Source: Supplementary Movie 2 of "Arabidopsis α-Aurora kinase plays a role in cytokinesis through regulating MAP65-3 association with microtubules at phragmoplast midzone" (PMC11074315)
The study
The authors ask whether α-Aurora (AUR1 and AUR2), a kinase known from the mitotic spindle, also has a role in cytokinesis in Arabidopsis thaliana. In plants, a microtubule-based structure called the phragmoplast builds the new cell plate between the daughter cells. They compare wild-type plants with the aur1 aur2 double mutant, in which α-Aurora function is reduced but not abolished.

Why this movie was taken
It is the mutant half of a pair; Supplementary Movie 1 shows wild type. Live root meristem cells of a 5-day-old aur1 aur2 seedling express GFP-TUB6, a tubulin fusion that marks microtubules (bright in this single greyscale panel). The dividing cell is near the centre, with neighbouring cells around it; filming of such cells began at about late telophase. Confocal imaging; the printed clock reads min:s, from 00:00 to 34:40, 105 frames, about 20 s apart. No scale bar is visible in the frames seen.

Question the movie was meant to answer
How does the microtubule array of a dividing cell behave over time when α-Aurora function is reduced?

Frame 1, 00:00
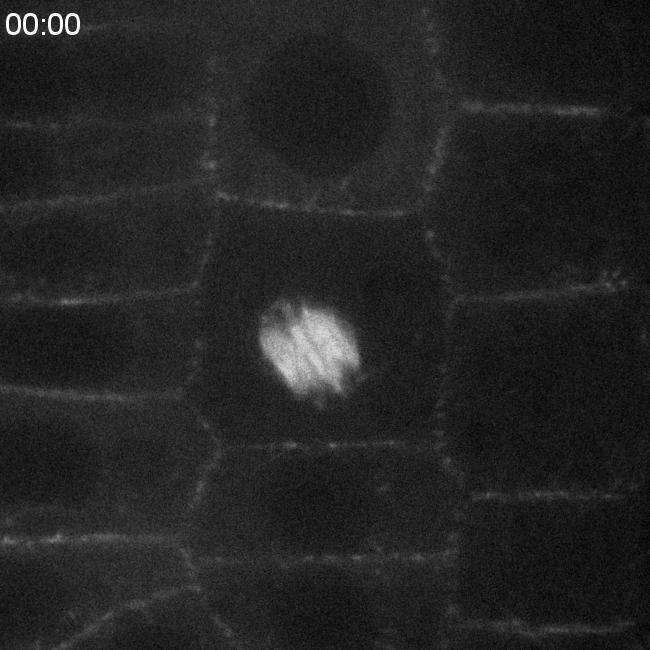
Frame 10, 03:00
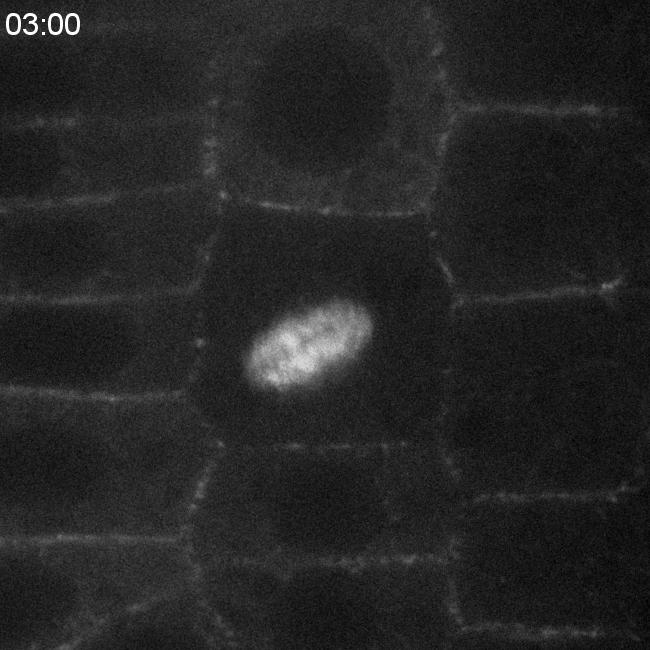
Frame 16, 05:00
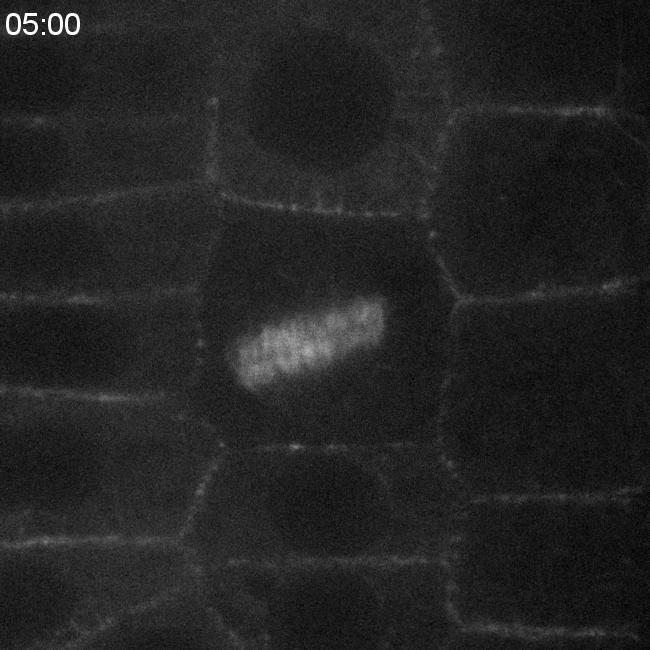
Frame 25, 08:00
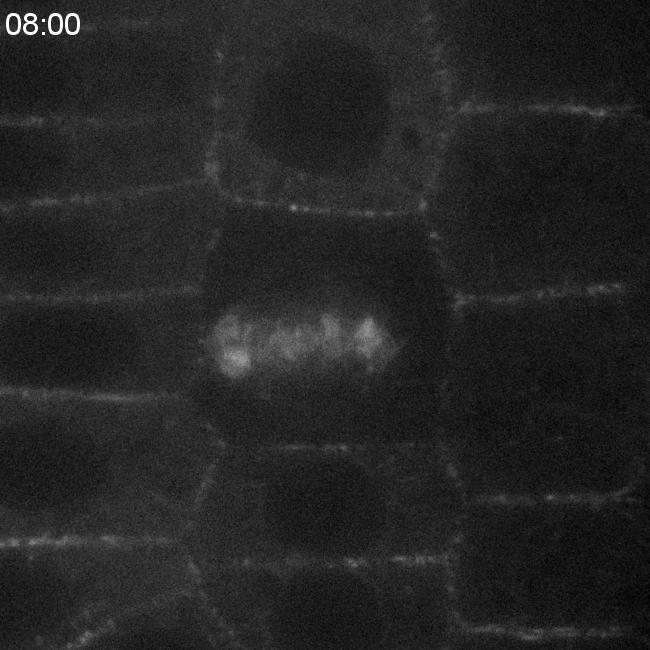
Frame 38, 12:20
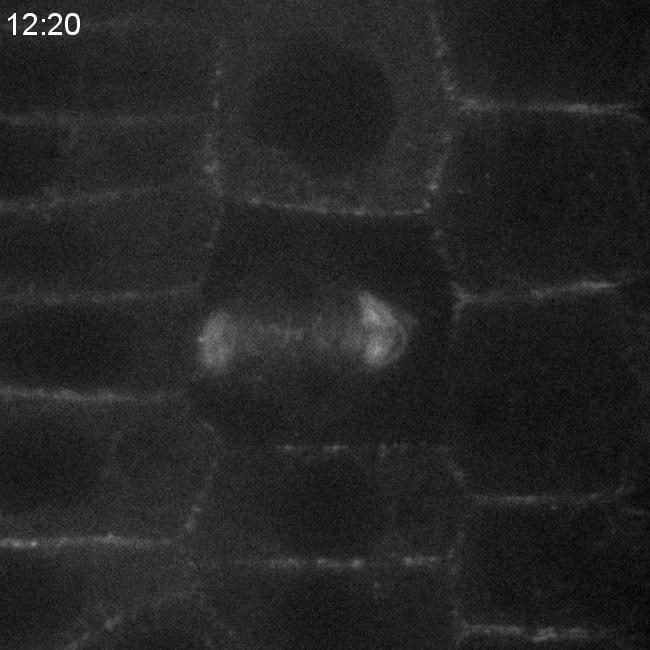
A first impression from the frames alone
The mutant phragmoplast crosses the cell slowly and in phases rather than at one reduced speed. Seen: the array widens at both rims until about 05:00. The free rim then makes little net advance, moves briskly from 08:00 to 10:00, stalls until about 13:20, creeps, speeds up again after 16:40 and reaches the wall near 28:40. By the earlier notes, the paired wild-type cell finished near 15:00. Inference: reduced Aurora activity may cause pauses (failed or delayed renewal at the front) rather than uniformly slower growth. A mean expansion rate would hide this. One cell cannot separate genotype from cell size, depth of section or ordinary variation.

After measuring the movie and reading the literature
One edge slows while the other keeps moving
In one mutant plant cell the right edge of the division machinery slows between 5 and 8 minutes while the left edge keeps advancing, and since slow stretches and lopsided arrival also occur in control cells, the movies do not show that the mutation makes the front pause.

The tests this claim needs - both rims in 3D, many cells and a marker of microtubule renewal - cannot be run on these movies. Two tests I could run came out against my first reading: correcting for tilt, and excluding section changes, leaves the first slowdown in place.

A phragmoplast grows outward as microtubules are renewed at its rim. In the one S2 cell, the right rim advances at 5-6 px/min to 05:00, at -0.1 to 1.0 until 08:00 under all three edge definitions, then recovers. The second stall, 10:00-13:20, appears in two of three definitions; under the third the rim moves at 3.9. From 16:40 it runs near-steadily to the wall. The fluctuating observation is therefore partly confirmed.

The phragmoplast as a whole does not pause at 5-8 min. The left rim advances 5.8-7.6 px/min, width grows about 7, and the midpoint shifts left. The array docks left at about 14 min and the right rim covers the rest. This is lopsided expansion; whether the array is moved bodily or renewed less on the right is untested.

Does Aurora loss cause it? The count does not favour that. In S2 one of two rims has slow runs of over 1 min. In wild-type S1 one of two does, and it survives exclusion of section changes (5, 5 and 10 of 14 clean windows). The tracked rim of the S9 control does too. In mutant S10 only width could be measured, and its slow run is where width levels off. Slow second-side arrival is seen in S2 and in the S9 control, and Fig. 4e agrees. My first draft had S9 and S10 exchanged; corrected, this removes the support for mutant-specific left-right uncoupling.

Evidence on the other side: wild-type jumps near 9:40 and 14-15 min fall at section changes, and clean wild-type speed is less variable (CV 0.21-0.48) than the S2 right rim (0.55-0.81), though from 14 windows per rim. A constant-speed surrogate reaches the f5 stalls only in its 1-5% tail, whereas f3 is ordinary. Residuals are mixed. A mutant-specific pause is thus not excluded, only unsupported.

The paper plots this cell's lopsided advance in Fig. 1c, reports its reorientation in Fig. 1b and gives mean speeds, without discussing phases in the passages read. Asymmetric docking in wild type is already described in PMC5443160. What is left is rim timing in one plotted cell.

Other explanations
1) Aurora-dependent pauses from failed renewal. For: right rim slow in 1 of 1 S2 cells, surviving tilt correction and focus exclusion; S2 speed CV above clean S1. Against: left rim of the same phragmoplast has 0-1 of 37 slow windows; S1 left has 5, 5 and 10 of 14 clean slow windows; S9 control also has slow runs. No EB1 or gamma-tubulin. About 0.12.
2) Section/focus artefact. It explains the S1 jumps, but not the S2 slowdown, which precedes the changes and survives their exclusion. Sole cause in S2: 0.05. Slow out-of-plane drift, which would give no abrupt change, cannot be excluded in a single section.
3) Tilt projection. Came out against: the stall persists along the axis (that tracker is noisy, left rim at 2-5 min reads -1.0 or -7.4). 0.03.
4) Steady growth plus tracking noise. Enough for f3, poor for f5. 0.10.
5) Bleaching. Right signal rises about fivefold from 5 to 21 min while left falls, so not simple bleaching.

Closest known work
PMC5443160 (opened by passages) is nearest: wild-type phragmoplasts sometimes dock asymmetrically, katanin mutants expand slowly and rotate. Same: slow, tilted, one side docks first. Differs: gene, tissue, no pause analysis in passages read.
PMC2490694 (opened by passages): BY-2 cell-plate diameter follows square root of time; actin disruption lowers the rate progressively. Differs: smooth, drug-treated.
PMC11074315 (source, opened): same cell, mean slowing, kymograph.
PMC4171706 (opened, no passage matched). PMC7866812 (abstract only): delayed expansion in a katanin mutant.
Left as new: only the rim-by-rim timing in one already plotted cell.

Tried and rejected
Tilt and focus as the cause in S2: tested and rejected. Mutant left-right uncoupling: rejected after correcting the S9/S10 labels. 'Wild type at least as uneven': narrowed, because much S1 unevenness is section change. Straight-line residuals as % of travel are mixed: S2 right over 0-28.7 min 2.9-4.9, S1 right 4.8-5.9, S1 left 5.5-9.9; but S2 right over 0-20 min 4.1-7.9 and S2 left 6.8-8.4. Lateral drift correction: not needed. S10 single-rim speeds: unusable, because the field drifts and jumps at frames 60, 93 and 115 (correlation 0.06-0.18). S2 left rim after about 15 min: faded, unreliable. Approximate scale inferred from Fig. 1: S2 left 0.27-0.33, S2 right 0.17-0.18, S1 rims 0.27-0.31 um/min. Not run: 3D tracking, renewal markers, many cells; the files do not allow them.

